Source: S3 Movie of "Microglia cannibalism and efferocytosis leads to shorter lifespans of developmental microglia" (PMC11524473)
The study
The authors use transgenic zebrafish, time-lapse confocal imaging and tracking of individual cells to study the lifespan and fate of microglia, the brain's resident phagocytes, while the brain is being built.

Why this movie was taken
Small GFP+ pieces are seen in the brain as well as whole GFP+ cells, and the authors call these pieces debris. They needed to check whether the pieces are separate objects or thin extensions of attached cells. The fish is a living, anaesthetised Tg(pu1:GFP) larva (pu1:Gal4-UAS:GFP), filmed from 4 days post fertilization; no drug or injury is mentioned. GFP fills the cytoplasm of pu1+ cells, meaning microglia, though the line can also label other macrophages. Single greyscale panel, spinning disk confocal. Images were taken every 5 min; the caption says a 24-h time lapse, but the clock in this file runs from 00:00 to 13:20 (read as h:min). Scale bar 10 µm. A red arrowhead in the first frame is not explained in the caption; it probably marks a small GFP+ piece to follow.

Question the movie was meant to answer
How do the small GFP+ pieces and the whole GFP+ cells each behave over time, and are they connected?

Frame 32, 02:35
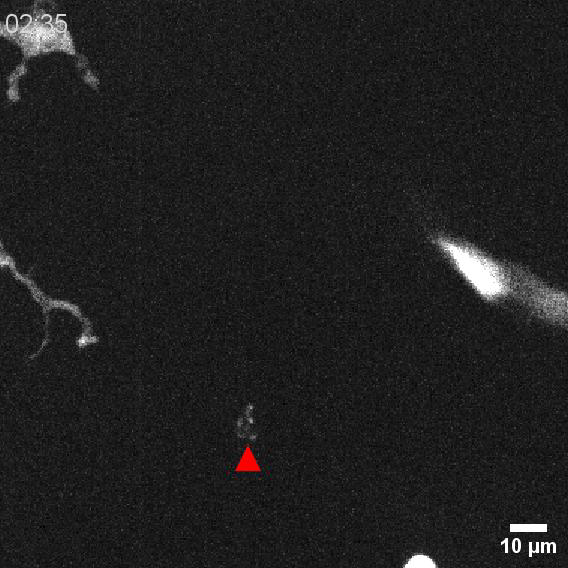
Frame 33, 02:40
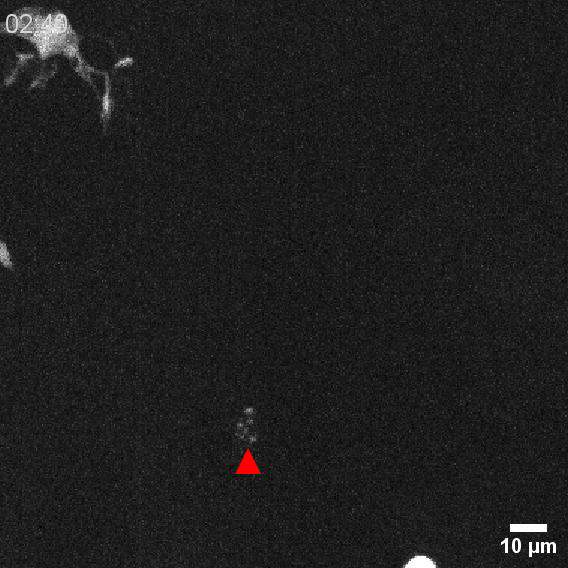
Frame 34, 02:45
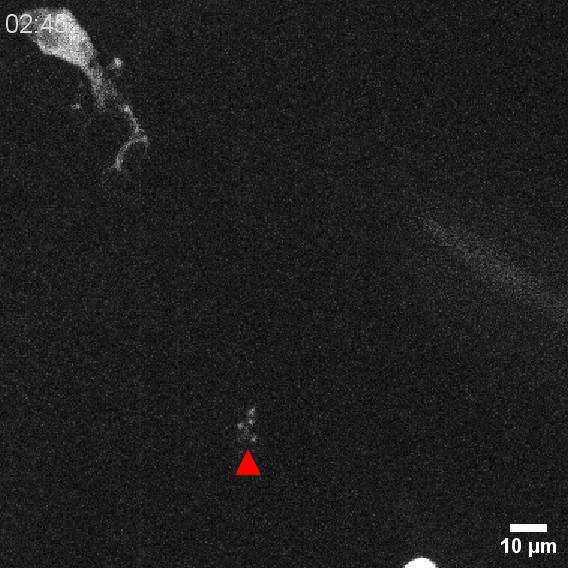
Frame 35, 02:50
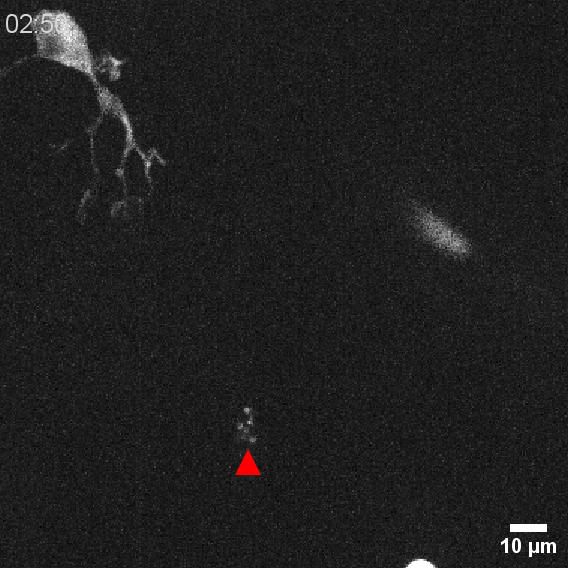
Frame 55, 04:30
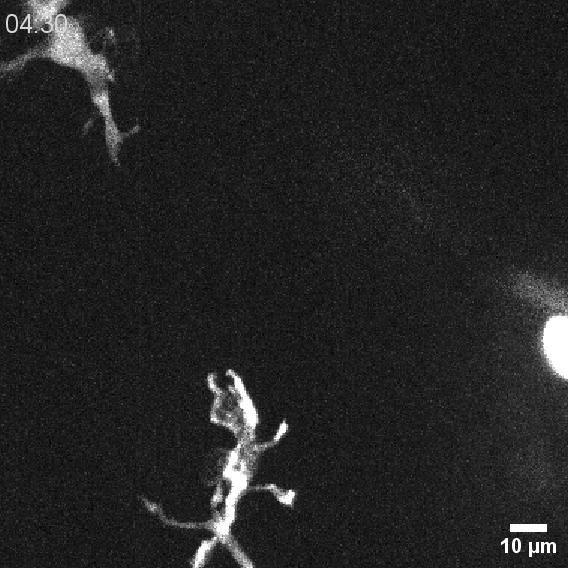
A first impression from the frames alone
A GFP+ process arrives from outside the field, pauses beside GFP+ debris, then cups it so that the puncta disappear in the order they are covered. Seen: a looped process about 20 µm away at 03:25 comes within about 4 µm by 03:30 and makes no clear advance for about 10 min. By 03:45 it opens a two-lobed cup over the lower puncta while the uppermost stays outside, and no separate puncta remain by 04:00. Known: microglia can take up corpses at branch tips. Inference: this is probably a pu1+ cell clearing remains that carry pu1-driven GFP, so microglia may clear microglial debris. The pause suggests a recognition or licensing step before the cup forms. Masking by the brighter process is not excluded at 04:00, although the site is bare later.

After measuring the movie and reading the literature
Branch covers microglial debris, which then disappears; authors report it
In one event, a branch of a bright microglia-like cell reaches a faint cluster of fluorescent specks, seems to draw back, returns and covers them, and they are not found once the site is clear; the authors already report this clearance, and nothing shows that the delay is a recognition step.

What cannot be tested comes first. Neither internalisation nor the moment of loss can be read from this single-colour movie: clusters injected by maximum projection under the bright process left the match score unchanged in 11 of 11 frames from 50 to 60.

What is seen, in one event, is this. A cluster of GFP+ puncta persists for over three and a half hours without its signal collapsing, while drifting about 10 µm. A brighter process arrives from below, going from about 24 µm away to 2-3 µm within one 5-minute frame. It does not simply pause. At 03:40 its head is no longer beside the debris and its highest visible pixel is about 10 µm away, although the drawn red arrow could hide a thin stalk. It then returns, flanks the lower puncta at 03:45, and by 04:00 no separate punctum remains. The bottom-to-top order follows from its direction.

The debris is later absent: the cluster is matched in 35 of 35 held-out early frames and in 0 of 30 late frames, where an injected real cluster would have been found. About seven hours lie between, and other GFP+ cells visit, so uptake by this cell is the best inference rather than a demonstration. One of three other movies opened, S1, shows a branch reaching and ringing GFP+ remains; S2 and S5 do not test the approach.

The licensing pause has no support. Tips of another cell retract over 3 µm in 43% of 58 steps, so withdrawal is ordinary. Against that reading, only 1 of those 58 steps was a standstill, so the near-still step between 03:30 and 03:35 would be unusual for that cell. The cup shape is not specific: the head is two-lobed while still far away. Published zebrafish work describes branch-tip cups, about 40% of them aborted, and branches that extend and retract within minutes.

The source paper already reports the main finding. The legend to this movie and to S1G Fig state that debris disappears after a microglia passes, S1I plots clearance speed, and Fig 3 shows cannibalism with photoconverted Eos. The S1 Fig image could not be opened. What is left is one partly hidden approach, withdrawal and return.

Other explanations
1) Hidden under the process at first, then degraded, moved or removed by another cell (two other GFP+ cells visit the area later). For: masking test, long coverage. Against: tight timing of arrival and loss. 0.20.
2) Drift or focus loss unrelated to the process. For: 10 µm drift. Against: strong match in 35 of 35 earlier frames and loss only when covered. 0.10. (These two and the best explanation sum to 1.)
3) Cup shape is usual for this cell rather than made for the debris. For: two-lobed head at frame 42 about 24 µm away, loops at 49-50 away from any visible GFP debris. Against: those loops may hold unlabelled debris. 0.6, and compatible with uptake.
4) The delay is ordinary extension and retraction. For: another cell's lowest tip moves a median 8.6 µm per 5 min, with 43% of 58 steps retracting over 3 µm. Against: only 1 of 58 of those steps was 1 µm or less, so a true standstill as between frames 43 and 44 would be unusual for that cell; the measure can also switch branches and is not from the same cell. 0.85.

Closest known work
Nearest: PMC11524473 (opened, source): the same event in the same movie, plus cannibalism shown with photoconversion. Left as new: only an apparent approach-withdraw-return of one branch.
PMC9674339 (opened, passages): zebrafish microglia engulf apoptotic neurons at branch tips; cups about 10 per hour, about 40% aborted; branches extend and retract at several µm/min. Same behaviour, neuronal target.
PMC4553390 (opened, passages): zebrafish spinal microglia extend and retract bulbous-tipped processes and engulf neuronal remnants in about 27 min on average. Neuronal target.
PMC9592609 (opened, passages): in mice, microglial debris is cleared mainly by astrocytes in vivo. Contrasts with the source, which already makes the microglial claim.

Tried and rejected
Fading before contact: no collapse of signal. Duplicated or spliced frames: none at 38-55. Debris-specific cup: not supported. Late persistence: 0 of 30 frames, with injection control passed. An earlier wider search gave 0.60 at frame 154 and 0.53 at frame 156, at the edge of the remaining dim cell, outside the site box. Seeing puncta through the process after 04:00: impossible, injected clusters are not recovered. Automatic gap measure in S1: unreliable because the thin process broke up, so S1 was read by eye.

